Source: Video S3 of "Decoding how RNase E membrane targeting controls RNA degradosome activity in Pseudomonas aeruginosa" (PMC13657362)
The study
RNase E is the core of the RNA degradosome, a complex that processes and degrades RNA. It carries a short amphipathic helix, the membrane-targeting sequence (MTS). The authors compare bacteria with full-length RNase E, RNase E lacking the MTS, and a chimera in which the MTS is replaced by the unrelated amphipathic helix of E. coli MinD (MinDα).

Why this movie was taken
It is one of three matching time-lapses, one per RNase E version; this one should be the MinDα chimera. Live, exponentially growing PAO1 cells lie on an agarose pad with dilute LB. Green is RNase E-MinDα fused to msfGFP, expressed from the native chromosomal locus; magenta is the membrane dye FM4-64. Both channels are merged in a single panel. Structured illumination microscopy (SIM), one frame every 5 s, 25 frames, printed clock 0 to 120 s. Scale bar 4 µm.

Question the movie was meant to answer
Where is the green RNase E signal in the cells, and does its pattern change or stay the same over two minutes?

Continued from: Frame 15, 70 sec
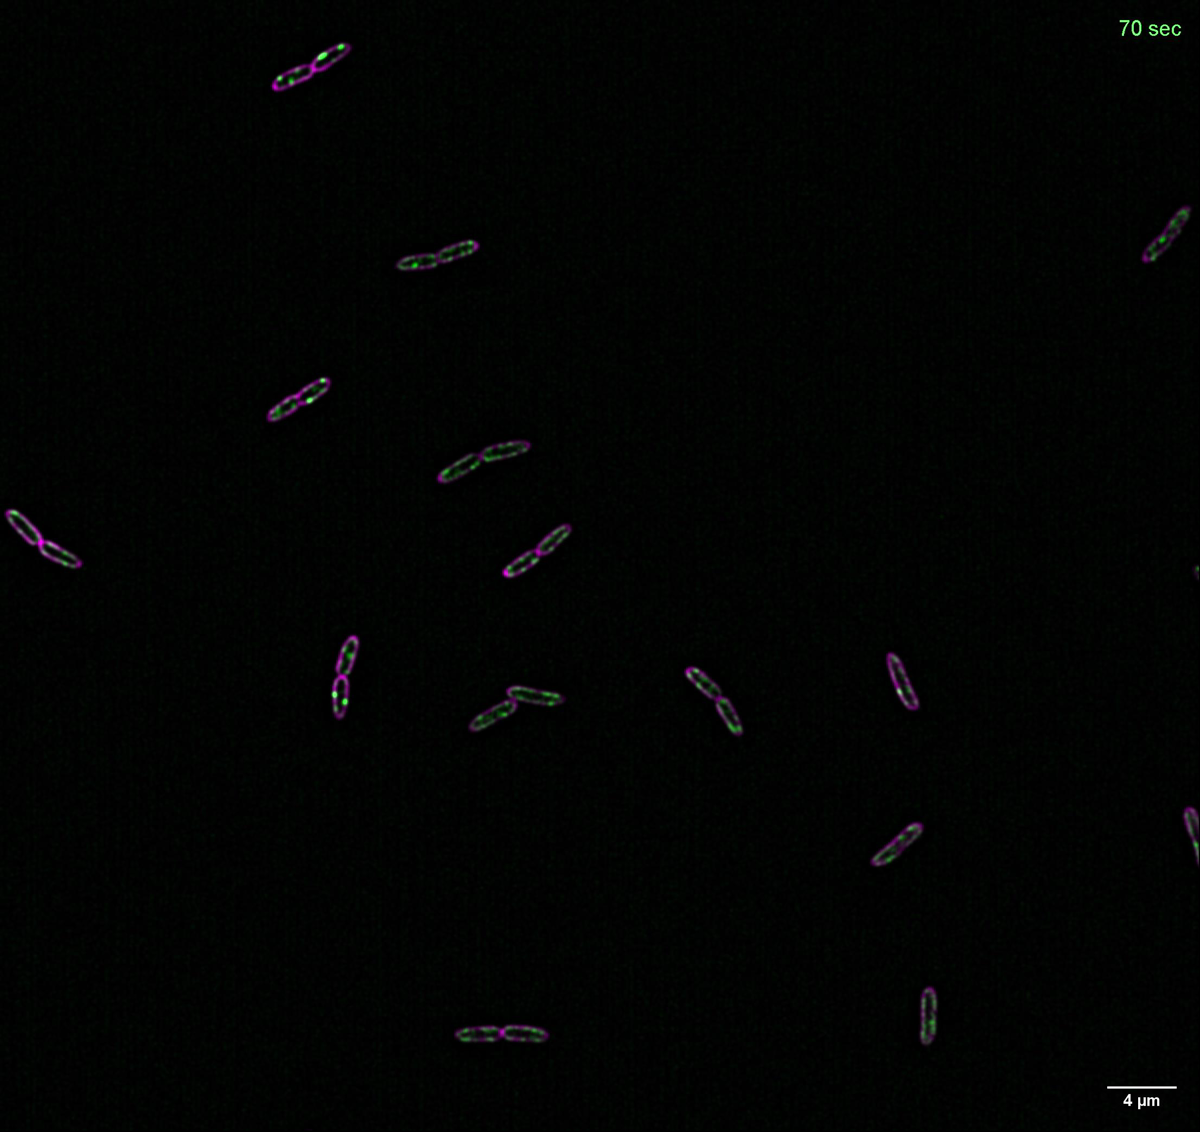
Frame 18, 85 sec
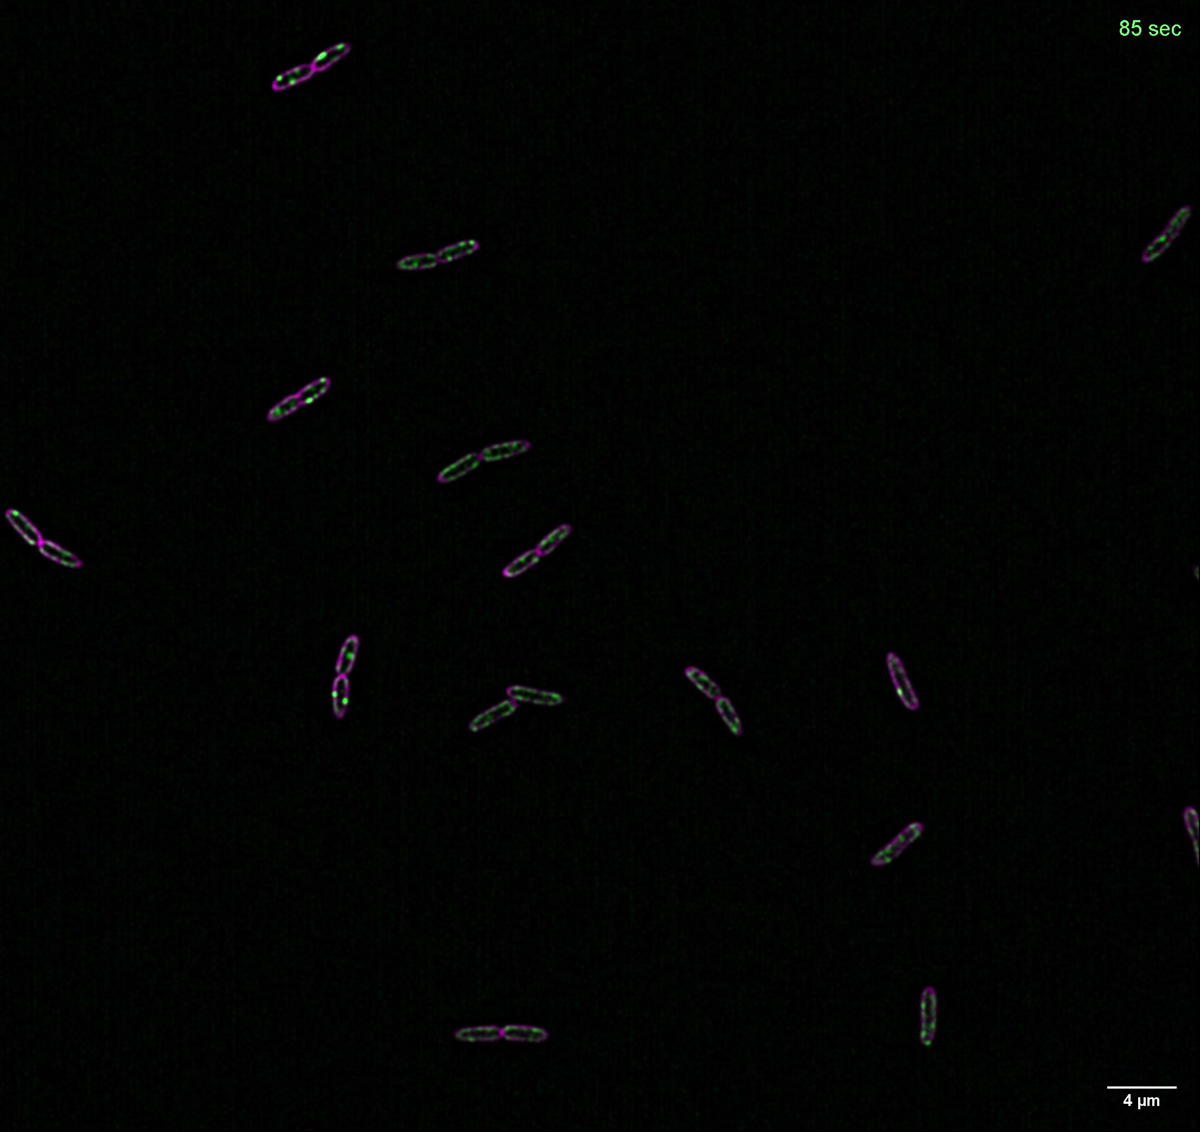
RNase E-MinDα shows that a weakened cluster need not be dissolving: in the three-focus pair, the lone focus is bright again at 75 s, when FM4-64 outlines soften, and remains visible at the same site through 85 s. A cluster that had dispersed would be unlikely to reform so precisely, so it probably persisted and shifted slightly in depth. The paired strong foci, the brightest pair's main focus and the unpaired cell's focus also stay in place.

Weak accumulations are less durable. In the dim pair whose outer pole was strongest at 65 to 70 s, msfGFP there declines gradually, by about a fifth at 85 s, without a matching rise at the opposite pole. In the pair with intense FM4-64 at its junction, one outer pole dips at 80 s and then brightens to a distinct punctum at 85 s. Neither change looks like transfer from pole to pole; each is local to its own stretch of membrane.

Many bacterial mRNAs have half-lives of a few minutes, with a median near 2.7 min in the related *Stenotrophomonas* [PMC5700063], so 85 s of persistence does not show that a focus outlives the RNA it may contain. The enzyme as a whole remains peripheral.

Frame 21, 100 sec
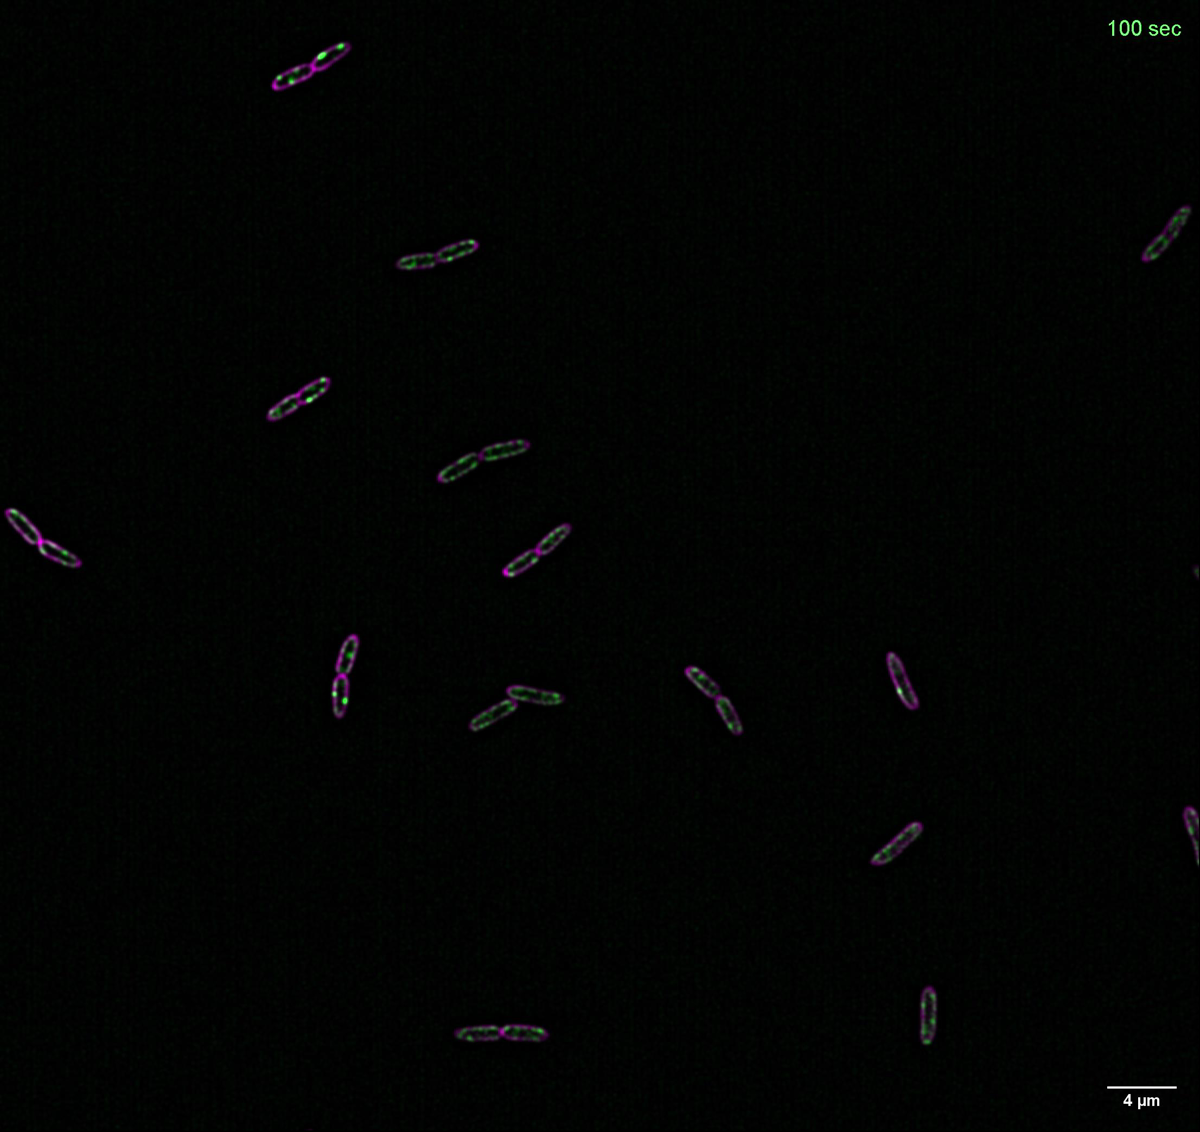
RNase E-MinDα holds its arrangement for another 15 s, with strong clusters anchored and the signal around them fluctuating. The brightest pair's main focus, the two strong foci of the three-focus pair and the unpaired cell's focus keep their sites at 100 s. The lone focus in the three-focus pair dims at 90 s, recovers at 95 s and weakens again at 100 s, and FM4-64 outlines sharpen, soften and sharpen in step. Its reversals therefore mainly report depth: it is probably a stable cluster above or below mid-cell, and molecular exchange is not needed to explain them.

Weaker puncta still come and go. In the pair with intense FM4-64 at its junction, the polar punctum is strong at 85 and 90 s and has weakened by 95 s, and a punctum stands out near the junction in the other half at 100 s. These are probably independent local changes, since the enzyme is not seen travelling between them. The cell interiors do not fill, so the rearrangements occur without visible mass release from the membrane.

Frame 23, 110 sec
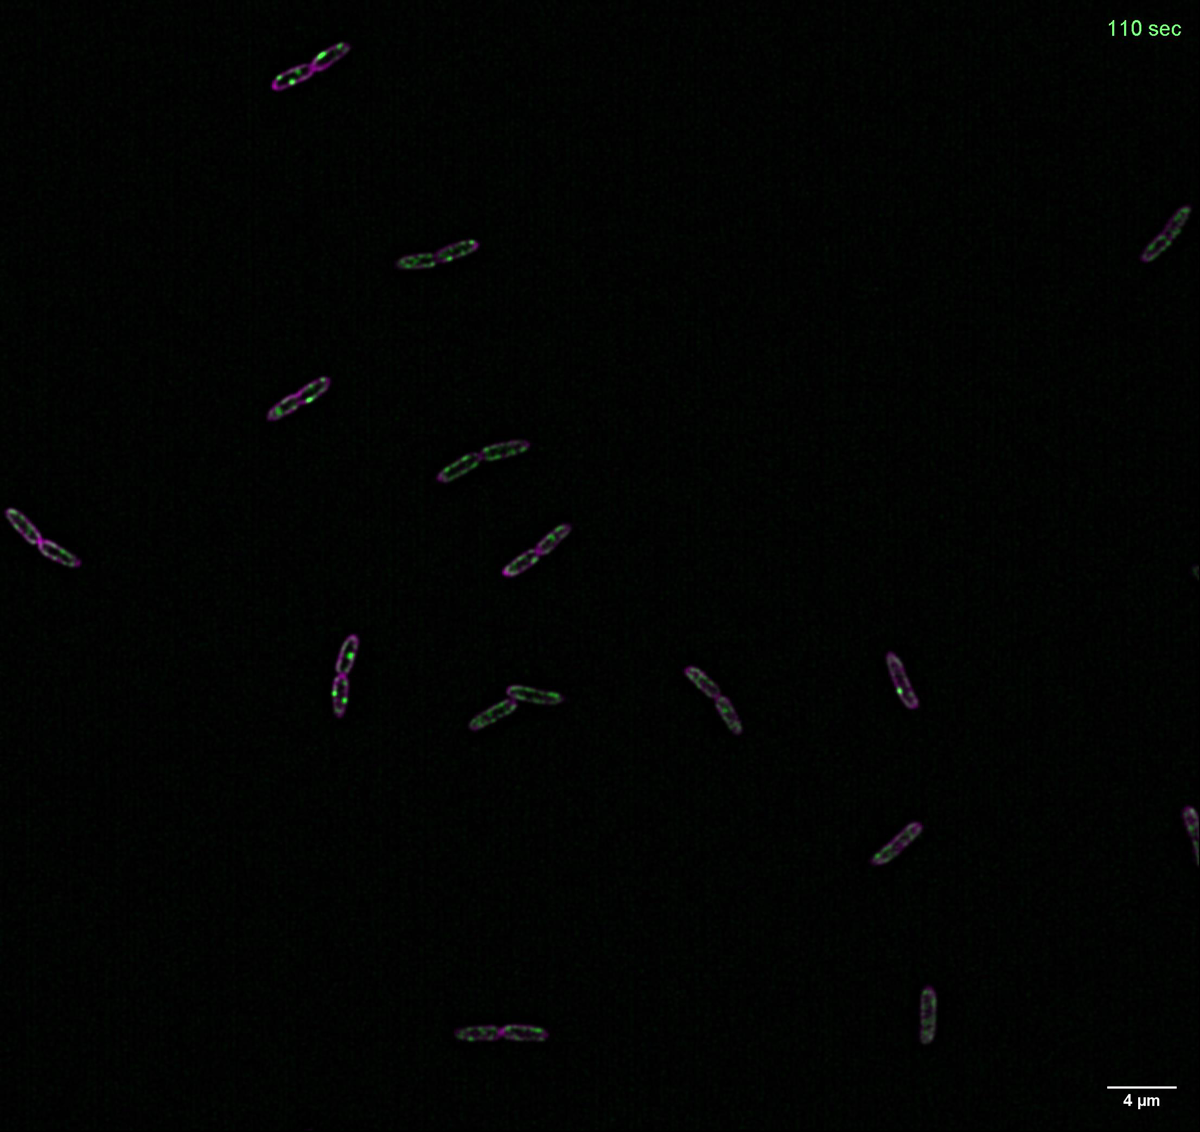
RNase E-MinDα keeps its strong clusters at fixed sites to 110 s, and one frame shows how much depth shapes what is seen. In the three-focus pair, the lone focus is faint at 105 s and twice as bright at 110 s, while one of the two foci in the sister half becomes relatively stronger and the other weaker. In the same frame, FM4-64 outlines lose about half their contrast against the cell centre, with softening across the field, and an isolated cell shows msfGFP more evenly across its width. This is best explained by a focus shift that brings the upper or lower membrane into view, rather than enzyme released into the cytoplasm, because the membrane dye changes along with the enzyme.

Clusters at different heights around the membrane respond differently to such a shift, some brightening and others dimming. Puncta appearing now, including one near an outer pole of the pair with a strong focus by its constriction, may therefore not be new assemblies. The persistent positions remain the firmer evidence for slow, possibly tethered clusters.

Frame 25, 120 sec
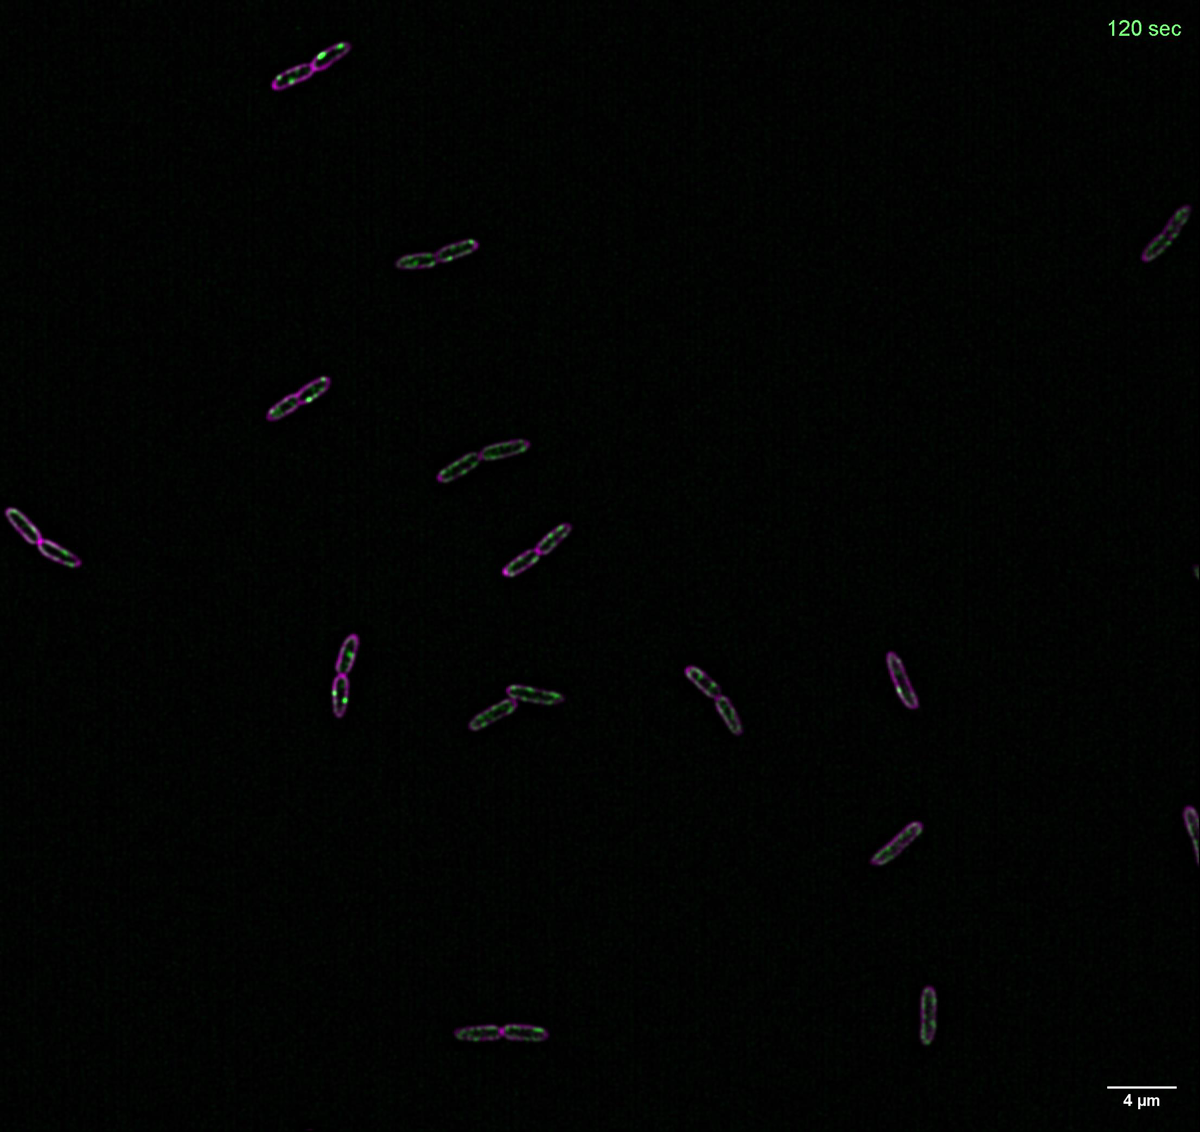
RNase E-MinDα ends the two minutes much as it began: held at the membrane, with strong clusters at fixed sites and weaker ones redrawn around them. About a dozen foci last the whole time, in only five of the fourteen whole cells or pairs; elsewhere the enzyme's pattern keeps changing. Total msfGFP falls by about 17% over the movie, probably through bleaching. The lone focus in the three-focus pair dims over the last 10 s while both foci in the sister half stay bright. FM4-64 outlines sharpen again and the isolated cell regains its peripheral msfGFP lining, which supports a brief focus shift at 110 s rather than release into the cytoplasm.

Over 120 s, a molecule diffusing at the *E. coli* rate could travel about 3 µm, so the persistent foci are probably large or tethered assemblies. If this is the chimera, an unrelated helix suffices for membrane placement and for clustering. In *P. aeruginosa*, truncated RNase E that keeps its MTS but lacks the rest of the C-terminal half lines the membrane evenly, and rifampicin disperses the foci [PMC11964227], so clustering probably depends on RNA-binding parts outside the anchor. The movie cannot resolve molecular exchange or show whether RNA decay is normal.

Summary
RNase E cuts RNA and scaffolds the degradosome. In the presumed chimera, the MinD helix replaces the native MTS as membrane anchor. From 0 to 120 s, RNase E-MinDα stays mainly at the cell periphery, as puncta along or just inside the FM4-64 outline, with dim cell interiors. In most cells these puncta keep rearranging: middling ones last about 35 s (median), and a cell's pattern resembles itself less as time passes (correlation 0.85 after 5 s, 0.67 after 115 s). About a dozen stronger foci, in five of fourteen whole cells or pairs, keep their sites throughout, moving less than 0.2 µm. A single RNase E molecule at the *E. coli* rate could travel about 3 µm, so these are probably large or tethered, perhaps through RNA and partner proteins. One equally bright focus fades away by 45 s. The focal plane shifts slightly between frames, most at 110 s, and explains the flicker of some foci, including the lone one in the three-focus pair. No pole-to-pole sweeping or visible release from the membrane occurs.

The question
RNase E-MinDα lies mainly at the membrane in discrete clusters. Over two minutes its overall distribution stays the same while its fine pattern changes in most cells. The companion movies put this in context. In the one with mostly internal foci, as expected without the MTS, over 90% of the brighter foci (above a fixed display brightness) stay for two minutes. In the one expected to be full-length, middling puncta last about 20 s (median) and patterns decay much as here. The foreign helix therefore restores membrane placement and most of the turnover. The same comparison shows that noise alone does not explain the turnover of weak puncta, and it persists between frames at matching focus. The movie cannot show whether molecules exchange within stable foci, 5 s sampling misses faster motion, and strain identity is inferred from file order and these patterns.

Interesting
1. The chimera may stall more easily than native RNase E: nine of its ten brightest initial foci last the movie, against one of eight in the presumed full-length movie. The MinD helix may loosen less readily, or these may be aggregates or large RNA-bound assemblies. Low to moderate confidence, because few foci in few cells contribute and brightness scales may differ. Test: photobleach single foci and add rifampicin.

2. RNase E-MinDα is sparse at strong FM4-64 septa, at about a quarter of its average along the cell, and the presumed native enzyme shows the same dip. MinD's helix is known to favour anionic lipids, often enriched at poles and septa, so lipid preference probably does not set cluster position. Moderate confidence, since the narrow constriction also offers less membrane in focus. Test: repeat in three dimensions and alter cardiolipin synthesis.

3. Sister halves of a dividing cell can differ: the brightest pair has larger foci in one half throughout. Clusters may be inherited unevenly or form by chance. Moderately sure of the asymmetry, unsure of its cause. Test: follow clusters through division in three dimensions and measure RNA decay in each sister.

